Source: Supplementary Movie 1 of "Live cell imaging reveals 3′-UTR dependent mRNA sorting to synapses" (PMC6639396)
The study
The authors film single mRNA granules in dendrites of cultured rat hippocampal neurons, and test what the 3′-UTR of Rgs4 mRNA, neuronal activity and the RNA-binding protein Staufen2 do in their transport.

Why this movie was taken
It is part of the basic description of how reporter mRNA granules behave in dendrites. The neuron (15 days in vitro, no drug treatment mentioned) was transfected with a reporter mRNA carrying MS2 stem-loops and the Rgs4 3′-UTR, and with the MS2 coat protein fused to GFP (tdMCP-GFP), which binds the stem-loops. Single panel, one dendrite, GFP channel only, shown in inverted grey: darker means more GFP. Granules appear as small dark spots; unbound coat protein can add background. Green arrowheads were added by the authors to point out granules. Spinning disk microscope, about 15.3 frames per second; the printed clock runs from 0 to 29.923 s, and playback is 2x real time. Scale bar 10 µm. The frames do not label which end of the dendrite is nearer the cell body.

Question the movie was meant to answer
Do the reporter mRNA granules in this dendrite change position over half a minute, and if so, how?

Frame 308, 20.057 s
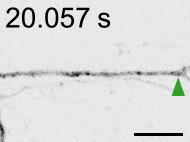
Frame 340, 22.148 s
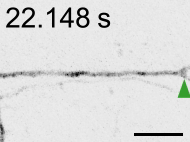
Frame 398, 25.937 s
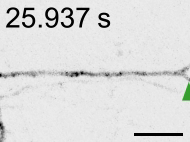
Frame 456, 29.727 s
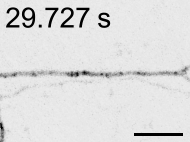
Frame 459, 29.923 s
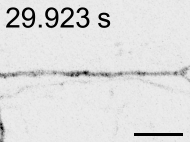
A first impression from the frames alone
The strongest moving granule loses most of its GFP signal while passing a stationary granule. Seen: a granule entering at about 26.0 s is a compact, very strong spot at 26.5, 27.3 and 28.2 s. It overlaps a weak stationary granule at about 28.1 to 28.5 s. By 29.0 s only weak spots remain, one at the stationary site and a faint one running on at nearly unchanged speed. The first runner was already weak around the overlap site at 0.85 s, so part of the loss is probably the shaft lying out of focus. Inference: the loss follows the encounter closely, so the granule could have split, leaving part of its mRNA at the site while a smaller remnant stayed with the motors. Alternatives are defocus, or the strong spot being several granules travelling together that separated. Partial unloading of a moving granule at a stationary one would be unusual and relevant to local mRNA delivery.

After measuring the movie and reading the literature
Moving mRNA granule fades, mostly by place
One bright moving mRNA granule loses about two thirds of its light as it passes a stationary one, but an earlier granule loses about half in the same pale stretch of dendrite and brightens again beyond it, so more than half of the fading belongs to the place, and whether the rest is mRNA left behind cannot be told from this single event.

Two tests the unloading claim needs cannot be made: whether signal is conserved between granule and site (detection at the site is unknown and the granule touches the black limit), and whether the granule stays dim beyond the pale stretch (the movie ends first). And in 10 crossings in two other movies, none combines loss with a site gain.

The observation itself holds. The granule that enters at 26 s runs at 3.0 µm/s and about 1,600 counts, meets a weak stationary spot near frame 432, and goes on as one faint diagonal at about 500 counts and 2.35 µm/s. It keeps 0.33 of its signal.

More than half of that loss needs no encounter. Beyond the spot lies a pale stretch where the shaft itself is dim. The first runner of the movie keeps only 0.52 there and is brighter again further on, though unevenly; a granule that had unloaded should not brighten again. In Supplementary Movie 3, two of two granules moving in opposite directions fade in one pale stretch and are bright on both sides. The late granule also passes another stationary spot with no loss. Fading tied to place is what is seen; defocus is my inference, and the first runner's failure to widen speaks against its simplest form.

Something is left over. The late granule keeps 0.64 [0.49-0.86] of what the first runner does, slows where the first did not, and the stationary site ends 300-400 counts higher, above 21 of 21 earlier blocks. This fits a granule leaving about a third of its mRNA, or two granules parting. But there is only one comparison runner, an alternative baseline makes the ratio unusable, and an earlier measure reversed it at x 49-54. Pairs of positions in Movie 3 reach 0.64 in 3 of 44 comparisons. The gain is about 2.5 sd and partly a shift of the spot; the site was nearly as bright at frames 349-356; and the first third of the loss came about 1 µm before the site.

The paper measures docking steps at synapses but I found nothing on partial unloading; the kymograph that seems to show this movie ends before the event. The nearest paper I opened reports apparent fusion of dendritic mRNAs. I put partial unloading at 28%. The remaining half of the one-minute recording, if kept, would show whether the granule brightens beyond the pale stretch.

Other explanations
(1) Partial unloading or splitting near the stationary granule, on top of the place effect: ~28%. For: R3-specific loss of about a third, site gain 300-410 counts, slowing at the same place. Against: 1 event, 0 of 10 crossings elsewhere, gain about 2.5 sd, the first third of loss came before the centre was reached, ratio 0.64 at the edge of variation between granules (3 of 44), residue partly a shift, 29 frames of follow-up. Conservation test not possible: detection at the site is unknown and R3 was clipped.
(2) Granules travelling together, one stopping: ~12%. For: speed change. Against: a single compact spot before. Not separable here from (1).
(3) Transient focus change, frames 425-459: ~5%. Nearby shaft dims slightly; the pale stretch does not get paler.
(4) Bleaching: not the main cause; flat at ~1,600 for 25 frames, then drops in ~1 s.
(5) Splice or repeated frames: excluded, frame differences uniform, 4.6-5.6.

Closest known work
Nearest opened: PMC8020670 (passages), molecular beacons in hippocampal dendrites, apparent mRNA-mRNA fusion events and multi-copy granules. Same: copy number of a granule can change on contact. Differs: fusion, not release in passing; endogenous mRNAs. What would be new is only partial release from a granule that keeps moving, which is not shown here.
PMC6639396, the source (opened): docking and undocking steps of reporter mRNA at synapses.
PMC10946522, PMC9804286, PMC13739103, opened by keyword: no passage on merging or splitting returned.
PMC11275876, abstract only: multi-transcript dendritic particles, fixed tissue.
PMC4111226, recalled as reporting merging and splitting of beta-actin particles in dendrites: not in the open collection, untested, so I make no claim of novelty against it.

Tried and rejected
Frame repeats, bleaching, overlap itself as the cause (x=14). Shaft-normalised site step (712, null sd 253) not relied on, because R3 is in the normalising window. Flank-baseline ratios: R3/R1 from -0.05 to 4.5 with wide intervals, not usable. Baseline-dependent R3 values after the event (561 with earlier, 313 with later baseline at x 39-44) show the systematic error. R2 (frames ~314-372) fades earlier, after x=14, with negative values and a poor track; not used as control, and not counted among the 2 of 2. Positive control: docking in Video 4 gives +1,178 (null sd 214), but no control of the size claimed here (~300) was available.

